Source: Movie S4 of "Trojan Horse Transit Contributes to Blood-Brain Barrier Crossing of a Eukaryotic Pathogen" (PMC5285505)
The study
The authors sort human phagocytes that have taken up the yeast C. neoformans, add them to layers of human brain endothelial cells (line hCMEC/D3), and test how free and internalized fungi interact with this barrier.

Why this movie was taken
It is part of the live-cell work following loaded THP-1 macrophages (a human monocytic line) on an endothelial monolayer grown on a soft collagen-coated polyacrylamide gel. Grey is the transmitted-light (DIC) image. Green is DFFDA, a dye that labels the THP-1 cells; red is the fungi, most likely the mCherry-expressing wild-type strain KN99α. The endothelial cells carry no fluorescent label. Two separate recordings are shown side by side, each with a printed label and its own clock, apparently hours:minutes: left 02:50 to 05:49, right 04:00 to 08:00. The methods give one image per minute. Arrows may be drawn on some frames by the authors. No scale is given.

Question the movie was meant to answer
What happens over time to loaded macrophages and to the fungi associated with them, in each of the two recordings?

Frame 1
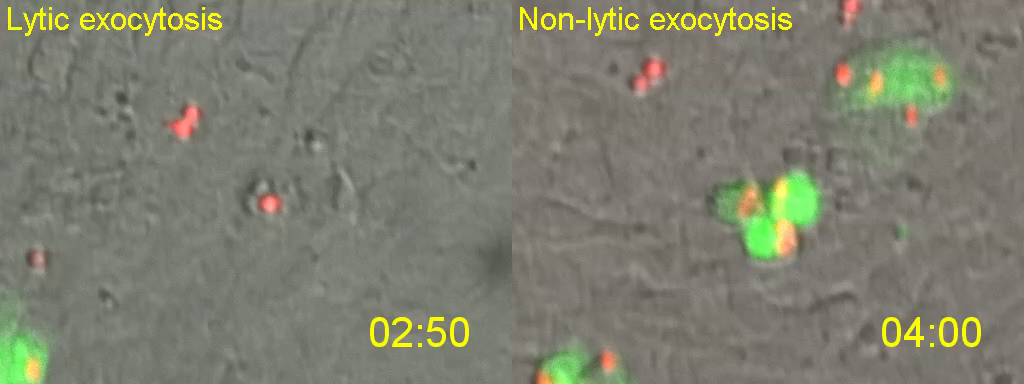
Loaded THP-1 macrophages sit on a brain endothelial monolayer carrying *C. neoformans*, a yeast that can survive and bud inside the phagosome. Normally a macrophage engulfs a yeast and tries to kill it in an acidified phagosome. From other work, *Cryptococcus* often resists this and gets out in at least three ways: the host ruptures and dies, the host expels the yeast and survives, or the yeast passes directly to another cell (PMC7692806). The printed labels assign one of the first two routes to each recording, but neither has happened yet. DFFDA marks the host cytoplasm, so abrupt dye loss would suggest lysis, whereas a yeast leaving a cell that keeps its dye and shape would suggest non-lytic release.

In the lytic recording, the only labelled macrophage is at the lower left edge, with fungal signal overlapping it; the other yeasts lie apart from any labelled cell, singly or in a small clump. In the non-lytic recording, a cluster of three rounded macrophages, two strongly labelled and one much dimmer, holds or touches several fungi, while a broader macrophage, probably flattened on the endothelium, has yeasts over its body and at its margin. Overlap in this projection cannot separate engulfed from attached yeasts. The unlabelled endothelium gives only faint DIC relief, so its junctions cannot be judged.

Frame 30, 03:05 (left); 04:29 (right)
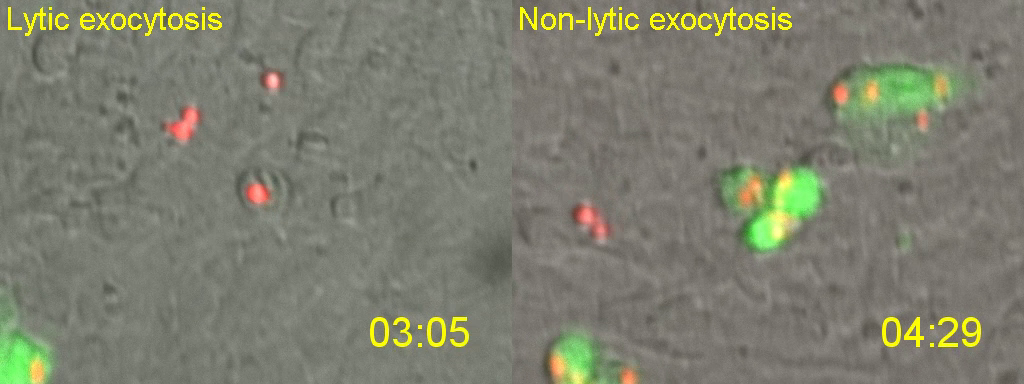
No macrophage has yet visibly expelled a yeast or burst, and the labelled hosts keep their DFFDA, so their membranes are probably still intact. The moving fungi are free ones. In the non-lytic recording, a pair and a short chain of yeasts travel past the phagocytes, and the chain leaves the view. *C. neoformans* has no motility, so fluid flow probably carries them. The pair then slows after about 04:14 and only turns in place, perhaps caught on the endothelium.

The macrophages are alive and remodelling: the broad one draws into a tapered shape with its associated yeasts, while fungal signal beside the lowest cell of the cluster comes to overlap it more. That could be uptake, or cell and yeast turning together.

In the lytic recording, only 15 minutes pass because its opening frame was held. One free yeast disappears and another appears, probably by drift. The central yeast now has a clear DIC rim, either its capsule or an unlabelled host cell.

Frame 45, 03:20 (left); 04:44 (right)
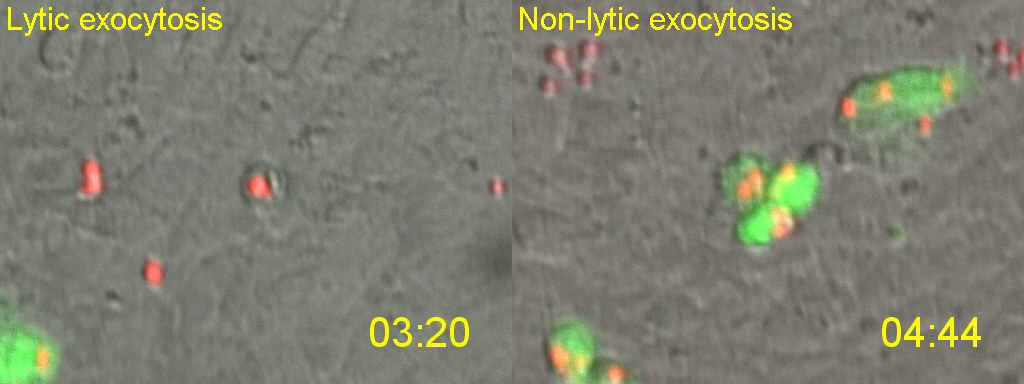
Neither recording shows a completed escape yet: the labelled macrophages keep their DFFDA and most of their associated fungi. The clearest shift is in the non-lytic cluster, where from about 04:42 the fungi on the lowest cell stand out at its flank with less host dye over them. This reverses the greater overlap noted earlier. The yeasts may be moving toward the host's margin, but rotation of cell and cargo would look the same, and they still touch the cluster. The broad macrophage tilts and carries its yeasts along, as expected for engulfed or firmly attached fungi.

The free pair I thought might be caught drifts out of view by about 04:39, so any attachment was weak; other free yeasts enter.

In the lytic recording, free yeasts drift at different rates, but the central yeast stays put inside its rim. It sits off-centre there, which favours an unlabelled or dye-depleted host over a capsule. A small projection from it could be a bud or a second yeast turning into view.

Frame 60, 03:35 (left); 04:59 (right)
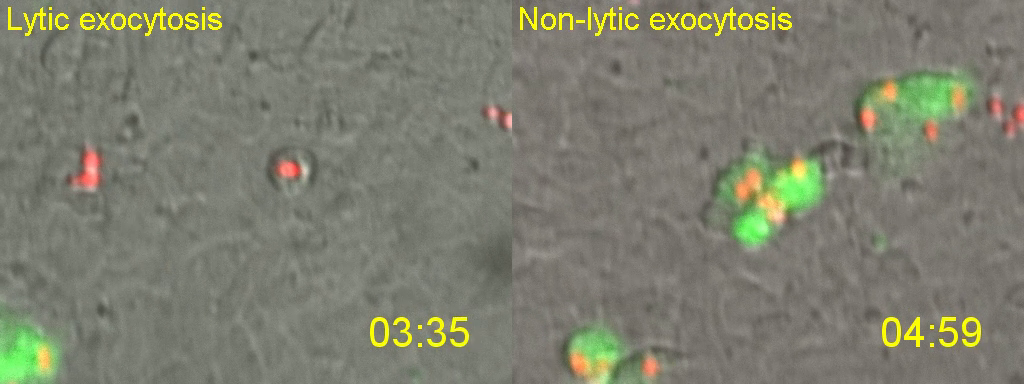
No macrophage has burst or expelled a yeast yet; the labelled hosts keep their dye and are mostly moving and reshaping. In the non-lytic cluster, the yeasts that stood out on the lowest cell's flank now lie where that cell meets its neighbours. This inward shift weakens my idea that they were heading for release, and favours host and cargo turning together. The dimmest cluster cell puts out a thin margin, probably a lamellipodium. The broad macrophage draws its dye-rich trailing end away from the cluster with its yeasts still attached or inside, leaving a thinner, dimmer skirt beside it.

In the lytic recording, I described the central yeast as staying put, but it now creeps about one and a half yeast diameters in 15 minutes, and the rim travels with it. Over the same time the nearby free clump shifts by less than half a diameter, while single free yeasts cross and leave within minutes. This joint movement is therefore neither field drift nor simple flow, and fits a crawling, dye-poor host, although a yeast with a large capsule, loosely held on the endothelium, remains possible. The yeast becomes more centred in the rim, which weakens the off-centre argument.

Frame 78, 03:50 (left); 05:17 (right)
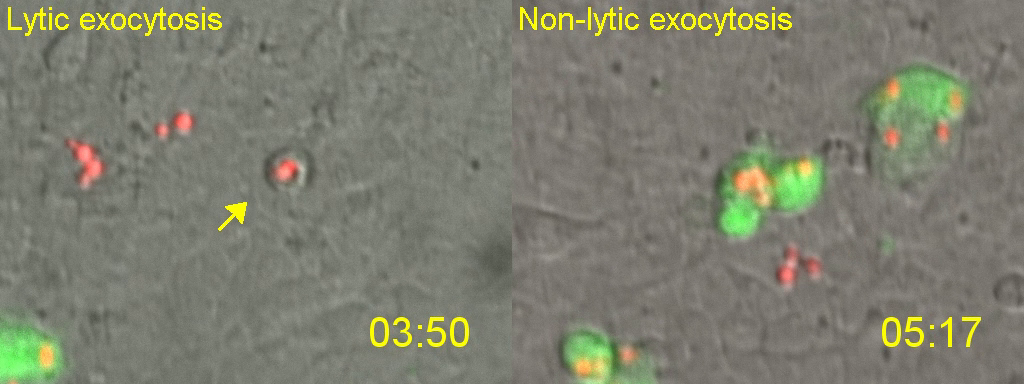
No escape is visible in either recording, but the fungal cargo of the non-lytic cluster regroups. Between about 05:02 and 05:08 the yeasts lying where the lowest cell meets its neighbours join those of the dimmer macrophage in one tight clump, leaving the lowest cell's body clear. They may have belonged to the dim cell all along, drawn inward as it reshapes. Direct macrophage-to-macrophage transfer, known from other work, is possible, but overlap here cannot show it. The free trio now below the cluster was not expelled: it drifted in from beyond the broad macrophage.

The broad macrophage extends its dim skirt, probably thin spreading cytoplasm. Two of its yeasts now lie within it, and all four stay with the cell.

In the lytic recording, a free pair drifts in and stops near the clump by 03:44. The clock then holds at 03:50 while an arrow marks the rimmed yeast. The authors evidently consider this the site of interest, which supports a dye-poor host over a capsule, though its rim is still intact.

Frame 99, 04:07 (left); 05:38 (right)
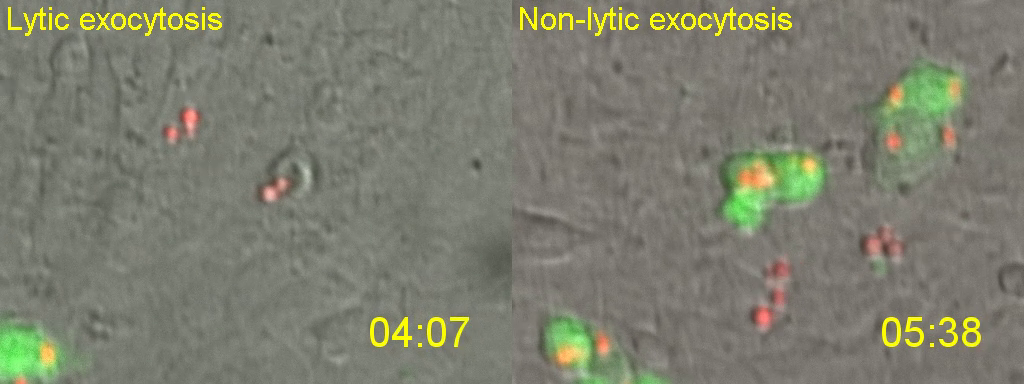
The arrowed yeast escapes in the lytic recording within a single one-minute image interval. At 03:53 the two-lobed fungus still fills the rim; at 03:54 its larger lobe is already outside and the smaller one lies at the edge of an empty, crescent-shaped body. A capsule would have travelled with the yeast, so the rim was almost certainly a host. The speed suggests a sudden opening or ejection rather than slow drift. The emptied body keeps a sharp DIC border through 04:07, so these frames show the exit but not the host falling apart. That the host was already leaky or dying is a guess: its lack of clear DFFDA could equally mean weak loading or an unlabelled endothelial cell. The smaller lobe is a bud or second yeast, leaving alongside the first. Both stay beside the emptied body through 04:07, probably held by its surface, by debris or by the endothelium, while the free clump drifts out of view.

In the non-lytic recording, the cluster and broad macrophage keep their dye and fungi while changing shape. The new yeast group below the broad cell drifted in from outside the view, so it is not an expulsion.

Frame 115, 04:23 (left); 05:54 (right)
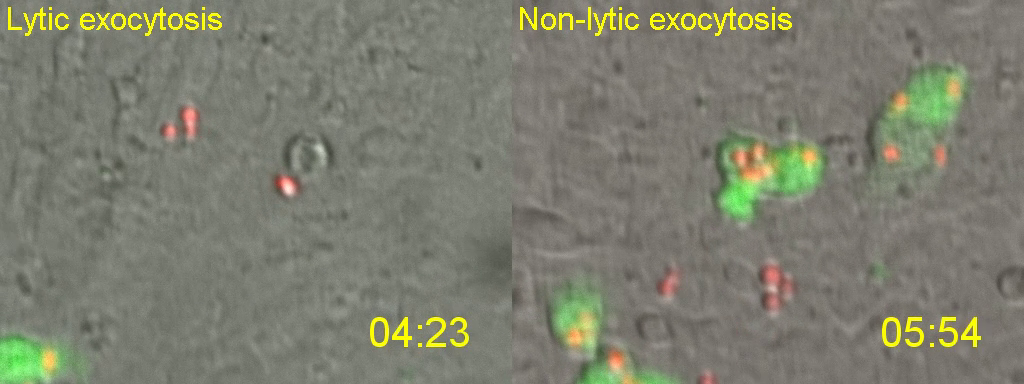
The emptied host in the lytic recording does not take its yeast back. The escaped pair turns beside it without re-entering, so something probably still tethers it, while the body rounds from a crescent into a nearly closed ring by 04:23. The gap seen after exit was therefore either an indentation left by the yeast or an opening that has partly closed. The ring still has a sharp border half an hour after the exit, though it remains dye-poor and empty of fungal signal, so breakdown has not yet begun visibly.

In the non-lytic cluster, the dim macrophage's clump loosens into separately visible yeasts within the cell outline. Host reshaping probably spreads the cargo, with no release. The pair passing beneath the cluster was not expelled: a free group drifts into the chain below, and the pair separates from that mixture. The macrophage near the lower left elongates and its DFFDA becomes diffuse, mostly after 05:51, but its yeasts stay inside its outline, so spreading or lifting out of focus is likelier than lysis. The broad macrophage keeps its four yeasts.

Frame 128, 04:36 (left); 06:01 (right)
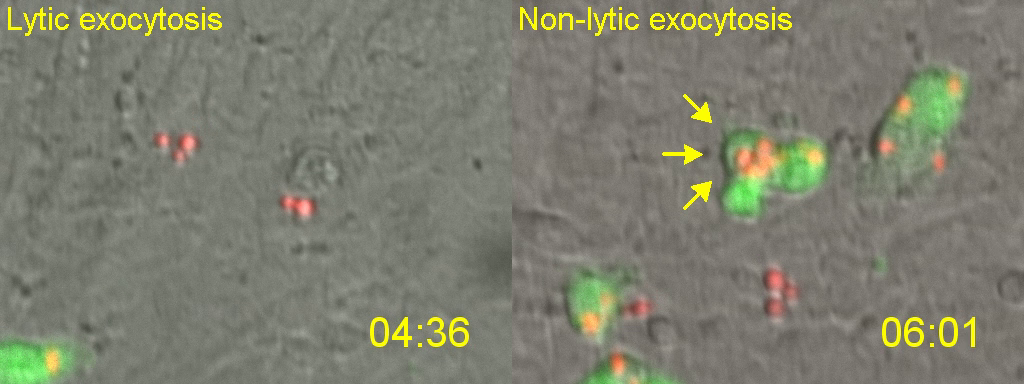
The arrowed dim macrophage in the non-lytic cluster still holds its yeasts at 06:01, when that clock pauses. Its DFFDA forms a continuous margin around the clump, so the host looks intact just before the event the authors apparently want to highlight; no expulsion has occurred yet.

The lower-left macrophage becomes more compact and sharply outlined while keeping its dye and yeasts, further evidence against lysis there. By 06:00 it extends a thin, dye-poor projection on the side facing a drifting free pair, which comes to lie beside the cell. This may be a probing protrusion, but the pair could have arrived by flow, and neither firm binding nor uptake is visible.

In the lytic recording, the remnant changes from a crisp ring at 04:29 to a fainter, granular body by 04:36. The empty host is probably collapsing or breaking down, though focus may contribute. The escaped pair now shows two distinct lobes and shifts together with the remnant, supporting a remaining tether.

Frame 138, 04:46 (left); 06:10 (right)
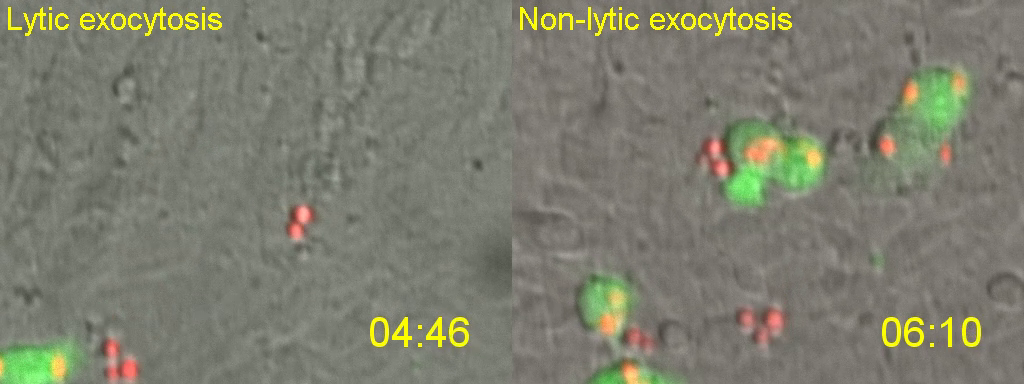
The arrowed macrophage expels part of its fungal cargo and stays intact, the non-lytic route named in the label. At 06:05 its yeasts are still packed inside, crowding toward the free side. By 06:07 they form a line crossing the margin, and by 06:08 two bright yeasts and a dimmer third sit outside. Fewer remain inside, so these were not drifting arrivals. The host keeps its DFFDA and closes into a smooth, rounded outline, arguing against rupture. A phagosome probably fused with the plasma membrane, as known from other work; yeasts leaving together suggests a shared phagosome, with the retained ones perhaps in another. The expelled group stays against the host through 06:10, without visible re-uptake.

The lower-left macrophage loses its projection and rounds up, while the free pair slips past its base; uptake is not seen.

In the lytic recording, the empty remnant fades into granular debris, supporting host breakdown. The escaped pair turns nearby, whereas a free trio drifts to the labelled macrophage.

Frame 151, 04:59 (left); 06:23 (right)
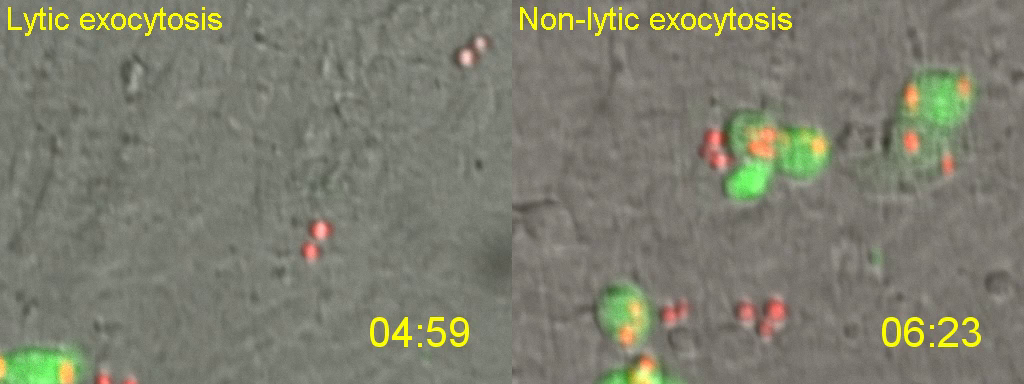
The non-lytic host survives its partial expulsion without visible re-uptake. Through 06:23 the expelled yeasts remain beside it while a separate clump stays inside. Its DFFDA is about as bright as just before release, and the rounded outline persists, so there is no sign of delayed lysis. The expelled yeasts may still adhere to its surface.

The broad macrophage redistributes its cargo: the yeast in its dim skirt moves inward toward the dye-rich body, probably as the cytoplasm reshapes around it. The lower-left macrophage stays rounded and keeps its yeasts; between 06:19 and 06:23 the free pair swings from its base to its flank and ends clear of it, so that contact led to neither firm binding nor uptake.

In the lytic recording, no host body can now be recognised around the escaped pair, only nearby granules. The pair turns and shifts slightly but does not wash away, so debris or the endothelium may still hold it. The trio near the labelled macrophage largely leaves view without uptake, and another pair enters from outside.

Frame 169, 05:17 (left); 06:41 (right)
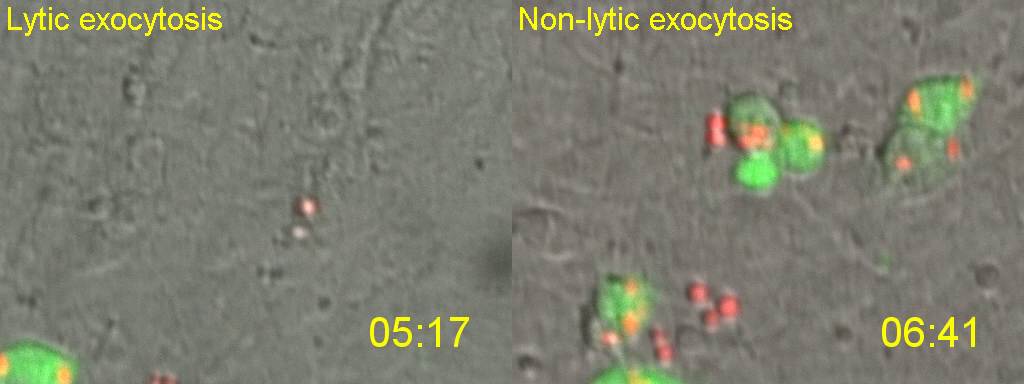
The expelled yeasts in the non-lytic recording stay outside their host, which still holds its retained clump and a smooth, continuous outline 34 minutes after release. This further supports survival, although its DFFDA has dropped by about a fifth since 06:23 while the adjoining cell's has not. A smooth outline argues against rupture, so slow leakage, thinning of the cell or a focus change is likelier. The expelled group swings into a tighter stack against the cell without visible re-uptake.

I called the broad macrophage's dim skirt its spreading cytoplasm, but from about 06:29 it becomes a rounded body with its own border and two yeasts, so it may be a second, dye-poor host. Beside the lower-left macrophage, another yeast appears by 06:35 within a pale, dye-poor body with DIC relief. The labelled cell keeps its own cargo, so this is probably a protrusion or a neighbouring dye-poor cell rather than a clear expulsion.

In the lytic recording, a free pair drifts in, brushes the escaped yeasts at 05:09 to 05:10, and is carried away by 05:17, while the escaped pair shifts only slightly. This contrast strengthens the case for a tether to debris or endothelium.

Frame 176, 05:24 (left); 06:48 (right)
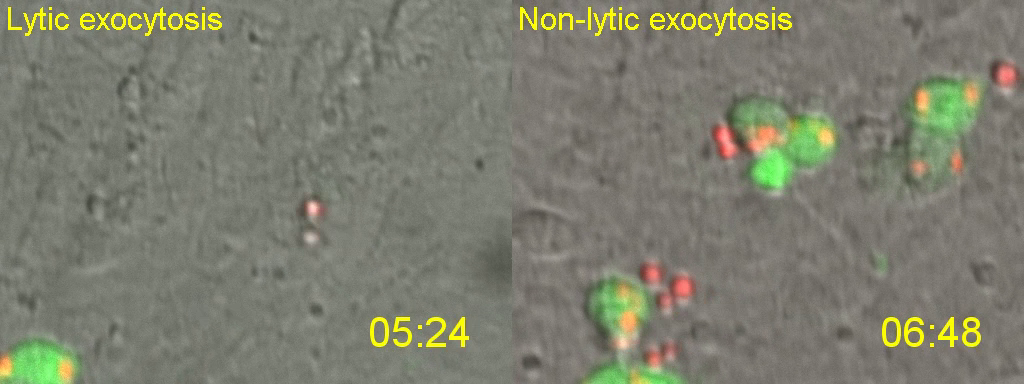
The pale body beside the lower-left macrophage moves with its own yeast in the non-lytic recording. Body and yeast swing beneath the labelled cell, a pale neck joins the two by about 06:45, and the yeast then draws closer as the cell rounds up. The pale material also reaches toward the bottom-edge cell, so this contact does not show that the body is a protrusion of the labelled macrophage; a second, dye-poor host crawling between the two is equally possible. No yeast is released. A free trio approaches to near contact by 06:48, probably carried by flow, without visible uptake.

The dye-poor body under the broad macrophage narrows with its two yeasts, leaving a faint granular skirt behind. Its separate border still suits a second host, but it keeps moving with the dye-rich cell. The expelled yeasts tilt against their intact host without re-entering.

In the lytic recording, the escaped pair only turns and creeps, while the free pair at the lower edge leaves view by 05:21, consistent with continued tethering.

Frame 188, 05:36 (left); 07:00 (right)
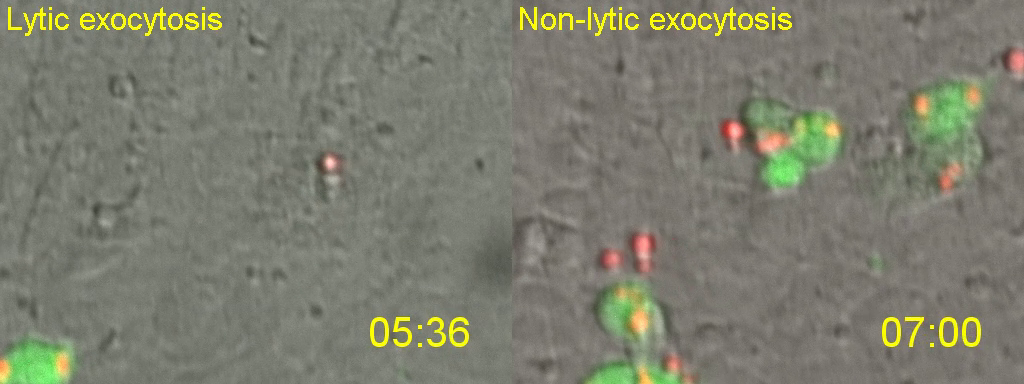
The escaped pair in the lytic recording no longer just turns in place. From about 05:28 it creeps steadily in one direction, covering roughly two yeast diameters by 05:36. Its faint granular surround makes transport by residual debris or an unseen cell plausible, although slow flow could also move it. This weakens my idea of a fixed tether to the endothelium.

In the non-lytic recording, the post-expulsion host keeps reshaping, becoming narrower and more angular. It draws away from the expelled yeasts, leaving a small gap by 07:00. Its DFFDA continues to fall faster than its neighbour's, but the cell keeps a border and still holds the retained clump, consistent with survival.

The pale body at the lower-left macrophage's base moves round to the other side by 06:56 as a bleb-like swelling with its yeast, then lies against the labelled cell's flank as that yeast comes to overlap the cell's outline. A pale strand still reaches the bottom-edge cell. Body and yeast move together, which fits either a dye-poor protrusion or a separate dye-poor host. The free trio swings over the cell and leaves contact without uptake. The two yeasts beneath the broad macrophage come together within its dye-poor body, with no release.

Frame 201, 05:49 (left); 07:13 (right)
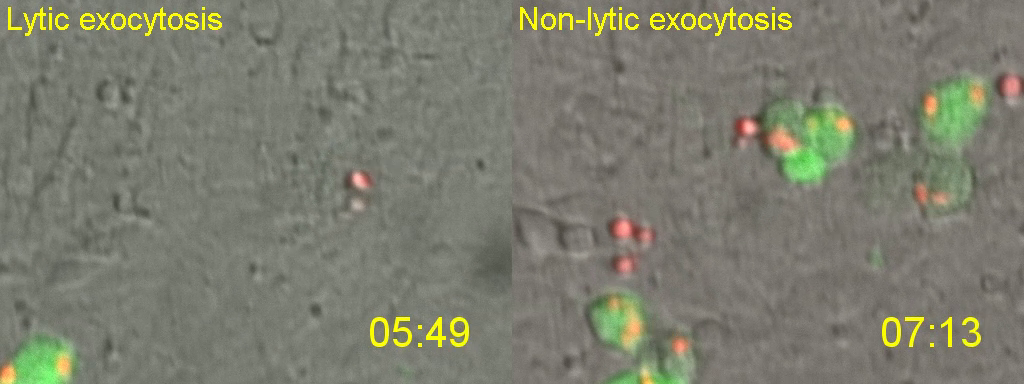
The non-lytic host is intact 66 minutes after release and probably still holds its expelled yeasts at its surface. It rounds up as its cluster compacts and shifts away, still carrying the retained clump. The expelled yeasts follow, mostly after 07:04. This shared movement qualifies the separation I noted at 07:00 and suggests a loose surface tether, though flow could contribute.

The pale body slides from the lower-left macrophage's flank back to its base by 07:06, and its yeast comes out from the labelled cell's lower margin at 07:06 to 07:07 and stays with it. By 07:13 the body has its own border and sits apart, while the labelled macrophage keeps its own yeasts. A separate dye-poor host that carries its own yeast is now the simplest reading, though a hand-over from the labelled cell cannot be excluded. The free pair beside the bottom-edge cell leaves view on its own, so no uptake is seen. The free trio nears the labelled macrophage around 07:04, then moves off without entering.

Under the broad macrophage, the dye-poor body rounds up, narrowing their contact and strengthening the second-host reading.

In the lytic recording, the escaped pair pauses, then after 05:43 moves away from the granules, which argues against debris carrying it.

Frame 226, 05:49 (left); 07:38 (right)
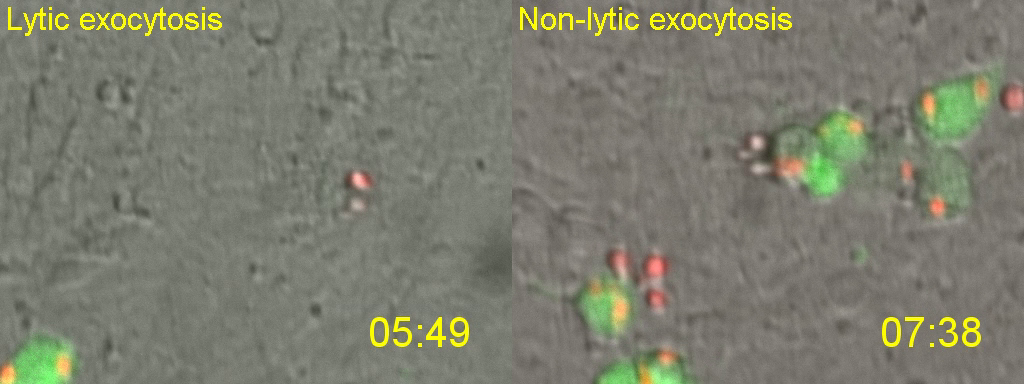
The post-expulsion host still has an intact, smooth outline around its retained clump 91 minutes after release, but its DFFDA has fallen to less than half of its level at expulsion, against a drop of about a fifth in the adjoining cell. The loss is gradual and came long after the yeasts left, which does not look like rupture; slow leakage, dilution as the cell spreads, or focus could contribute. The expelled yeasts swing along its flank as the cluster turns, then by 07:34 spread into two bright bodies and a smaller third. This matches the group seen at 06:08 and supports a loose surface tether without re-uptake; their weaker mCherry probably reflects a change of focus or orientation.

The dye-poor host under the broad macrophage spreads, separating its two yeasts, then narrows. By 07:38 one yeast lies beyond its main outline but over the faint skirt, so it may still be inside thin cytoplasm rather than released.

The free trio reaches the lower-left macrophage by 07:34 and pivots, one yeast overlapping its margin. The cell has a thin process on its far side, but contact is not yet uptake. The yeast-bearing, dye-poor body has left its base and now moves with the bottom-edge cell, so it adheres to that cell or belongs to it.

The lytic recording has ended at 05:49.

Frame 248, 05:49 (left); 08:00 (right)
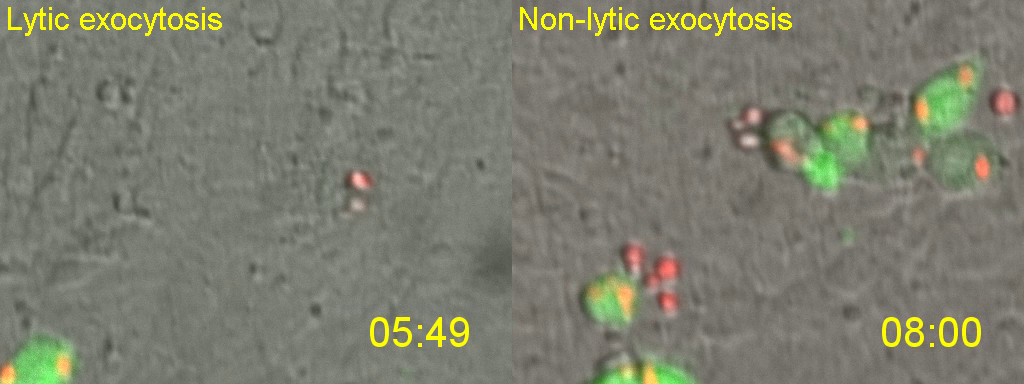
The non-lytic host still has an intact, rounded outline 113 minutes after expulsion, when this recording ends. Its DFFDA stays low but no longer falls. Its retained clump stretches into an oblique row, and the expelled yeasts stay against its flank without visible re-uptake. A lasting, reshaping cell body after partial cargo release is the best evidence here for non-lytic escape, although viability itself is not reported. In the lytic recording, by contrast, the emptied host broke down.

The dye-poor host below the broad macrophage swings up beside it, carrying one yeast at its far pole. The other yeast stays at the edge of the faint skirt, and a gap separates it from this host around 07:53 before the host swings back. I placed both yeasts in one host, but the skirt now looks like a separate flattened body next to the cluster and may hold this yeast, though it could have been left outside.

The free trio swings along the lower-left macrophage's flank, then moves slightly off without uptake. A small fourth fungal body, already seen with the group before it reached this cell, shows again among them and is probably a bud.

